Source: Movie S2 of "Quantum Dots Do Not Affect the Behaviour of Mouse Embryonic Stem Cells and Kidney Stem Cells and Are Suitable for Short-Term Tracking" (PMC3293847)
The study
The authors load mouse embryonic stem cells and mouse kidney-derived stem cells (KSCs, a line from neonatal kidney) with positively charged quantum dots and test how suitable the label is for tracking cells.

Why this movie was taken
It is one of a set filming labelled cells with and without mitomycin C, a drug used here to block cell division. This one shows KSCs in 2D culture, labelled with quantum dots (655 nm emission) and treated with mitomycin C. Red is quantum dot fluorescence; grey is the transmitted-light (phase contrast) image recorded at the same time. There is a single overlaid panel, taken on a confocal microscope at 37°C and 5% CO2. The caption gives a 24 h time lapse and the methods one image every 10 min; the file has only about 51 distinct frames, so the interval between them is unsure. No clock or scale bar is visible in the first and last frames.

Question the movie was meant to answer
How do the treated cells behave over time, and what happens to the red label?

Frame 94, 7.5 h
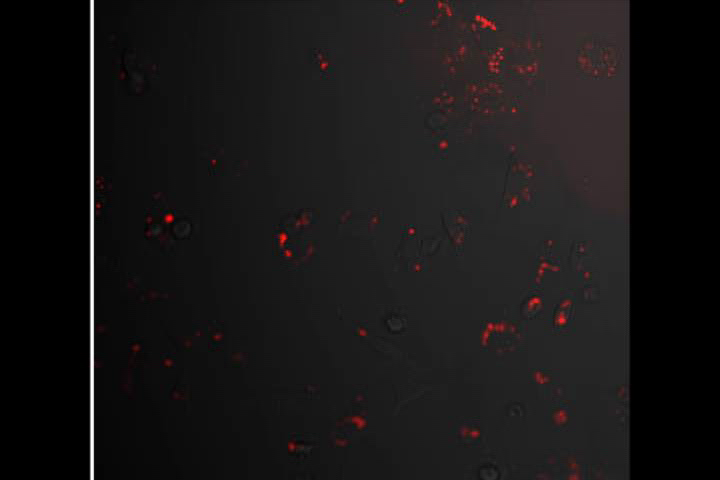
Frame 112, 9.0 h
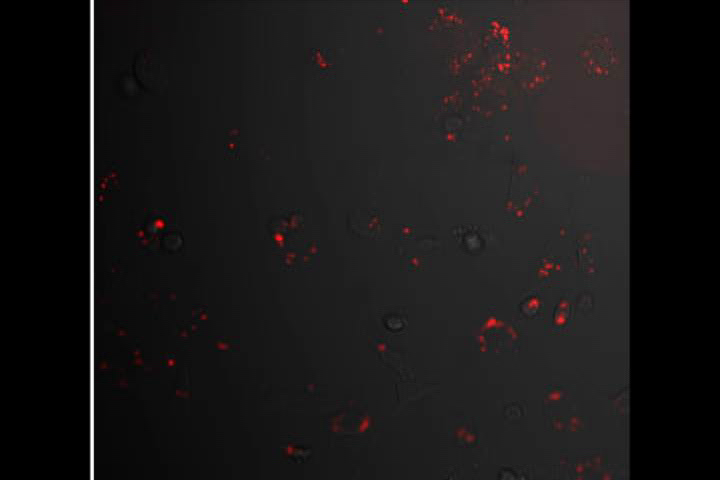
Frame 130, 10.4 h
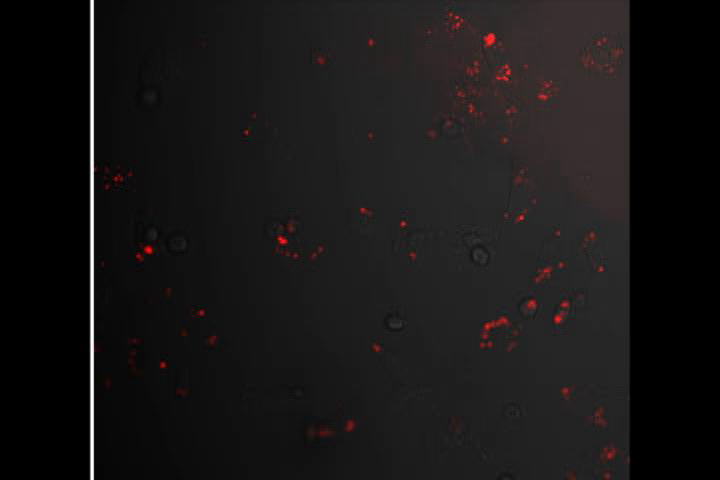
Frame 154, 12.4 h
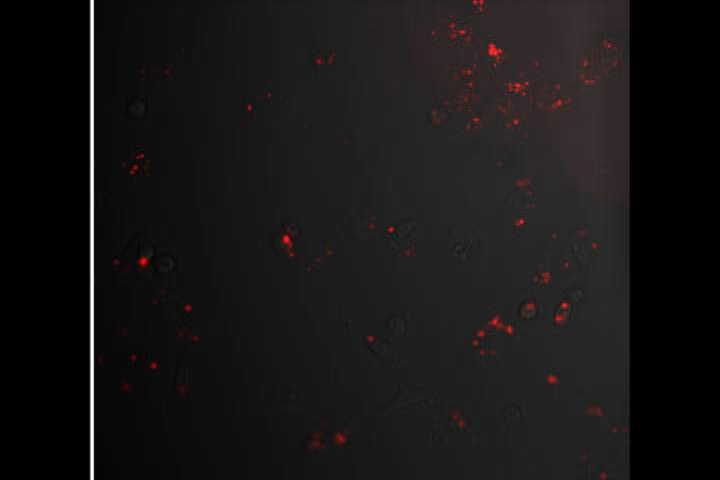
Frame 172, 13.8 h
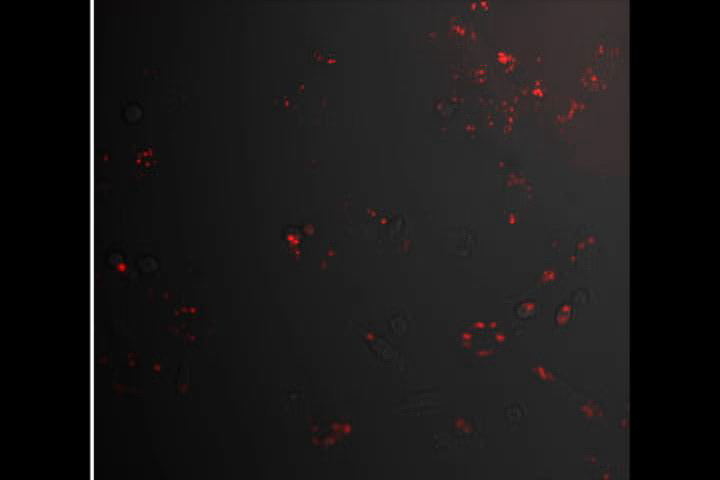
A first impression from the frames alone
A lone quantum dot punctum, sometimes a pair, travels persistently through apparently empty space, then turns back. Seen: from about 7.5 h a tiny isolated punctum moves smoothly, first upward and inward and then across, covering roughly a quarter of the field width by about 21.6 h. It then drifts back by 24 h. At several times it looks like two spots close together (e.g. 9.0, 13.8, 14.8, 18.2 h). No cell outline is visible around it. Nearby cells, including the brightest spot at far left, move the opposite way for much of this time, and ruptured cells stay fixed, so stage drift does not explain it. Inference: it is probably a very flat, almost unlabelled KSC carrying one or two loaded vesicles. If so, one vesicle can report hours of migration, and weak label need not mean a weakly motile cell. The more unusual alternative is a motile anucleate fragment or shed, labelled vesicle being carried by a cell. It is not clear in earlier sheets, so its origin (focus change, entry or shedding) is open.

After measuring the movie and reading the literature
The travelling red dot is a faint cell
A red spot that seems to wander alone across empty space usually has dimmer spots travelling with it, so it is most likely one weakly labelled kidney cell whose outline the compressed video does not show.

Cell identity cannot be tested directly here: there is no nuclear or membrane dye, and compression has flattened the grey image around the track. What can be tested is whether the spot travels, and whether it is alone.

It travels. In 36 of 36 distinct images from frame 88 to the end it can be followed up and right, down and right, and finally back left: 348 px of path, at most 174 px from its start, with persistent displacement (MSD exponent 1.53). Drift is far smaller, and an automatic linker recovers a track with the same ends.

It is usually not alone. A dimmer spot sits up and to the right in 27 of 36 images. Rotating the search sector gives 9, 3 and 8 of 36, and looking at the same places at other times gives 4 of 68. One companion, linked independently from frame 112 to 214, moved 98 px while the main spot moved 100 px. Around frames 178-214 several spots form an open cluster, like the spots around a nucleus in Figure S1.

Three results go against a simple story. The step correlation I first took as evidence is produced by the search window itself: shuffled offsets give nearly the same values, although the offset does change more slowly than when shuffled. Later companion tracks are fragmentary and do not match the main spot's displacement. And the mover is not average: its median step and excursion are the largest of 59 long tracks in this movie, though untreated KSCs in Movie S1 reach comparable values.

The origin is probably the left cell cluster, where an arc of faint spots at frames 64-76 becomes a string pointing outward at frame 88. The spot is nearly absent at frame 82, so this is inference.

Long-travelling spots occur in S1 (13 of 87 long tracks over 100 px), S2 (4 of 59) and S3 (1 of 20), and in 0 of 22 in S4, where cells are dying.

A weakly labelled crawling KSC is therefore the best reading, at about 88%. Its summed red is a sixth to about a third of three other labelled groups. 'Lone' is not supported, and 'flat' is untested. From one cell nothing follows about label and motility in general. A carried particle or anucleate fragment remains possible but unlikely. The source caption already says that these cells 'only migrate around the dish' and stay labelled; dot inheritance and perinuclear location are described elsewhere. What is left as new is one trajectory.

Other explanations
1) Shed vesicle or debris carried by an unlabelled cell: about 6%. For: persistent motion, patchy companions. Against: companions more frequent than in all three rotated sectors and open cluster.
2) Motile anucleate fragment: about 4%. For: weak label, no visible outline, unusually fast for S2. Against: the spots spread over about the size of a cell (by eye).
3) Unrelated spots entering and leaving focus: about 2%. Against: 2 of 36 ambiguous images, MSD exponent 1.53, companion excess.
4) Stage drift or compression artefact making the track: under 1%. Drift at most about 11 px against 174 px. Compression does explain the empty-looking background and some false satellites.

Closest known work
Nearest: PMC3293847 (source; passages and figures opened): reports that labelled, mitomycin-treated KSC migrate; it does not track them or describe this cell.
PMC3742022 (passages opened): rat pancreatic stem cells with dots; 242 divisions scored, equal and unequal inheritance about equally common. Same: dot aggregates followed in live cells, uneven label; differs: division, not migration.
PMC6417192 (passages opened): mesenchymal stem cells, dots in endosomes, mainly perinuclear after 24 h. Same: vesicle location; differs: no migration track in the passages read.
PMC10052325 (opened, no match for my terms; otherwise only its abstract was seen).
PMC11187097 (not opened, listing only): migrasomes left behind by migrating cells.
Left as new: only the description of this one trajectory.

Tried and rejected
Step correlation as proof of co-movement: rejected, because the search window builds it in (null 0.58 and 0.53). Raw count of all neighbouring peaks: rejected, inflated by ringing. Drift: rejected. Outline in high-pass grey: not recoverable. First 'ring cell' brightness had a wrong position; corrected. The first reader's statement that nearby cells move the opposite way holds only in part: the bright left spot moves left during f88-f190, but another left group moves right after f130. No speed in micrometres: no scale bar, and 51 images do not fit 10 min for 24 h. The partner sector was chosen after seeing the images; rotated and time-shifted controls were added later.

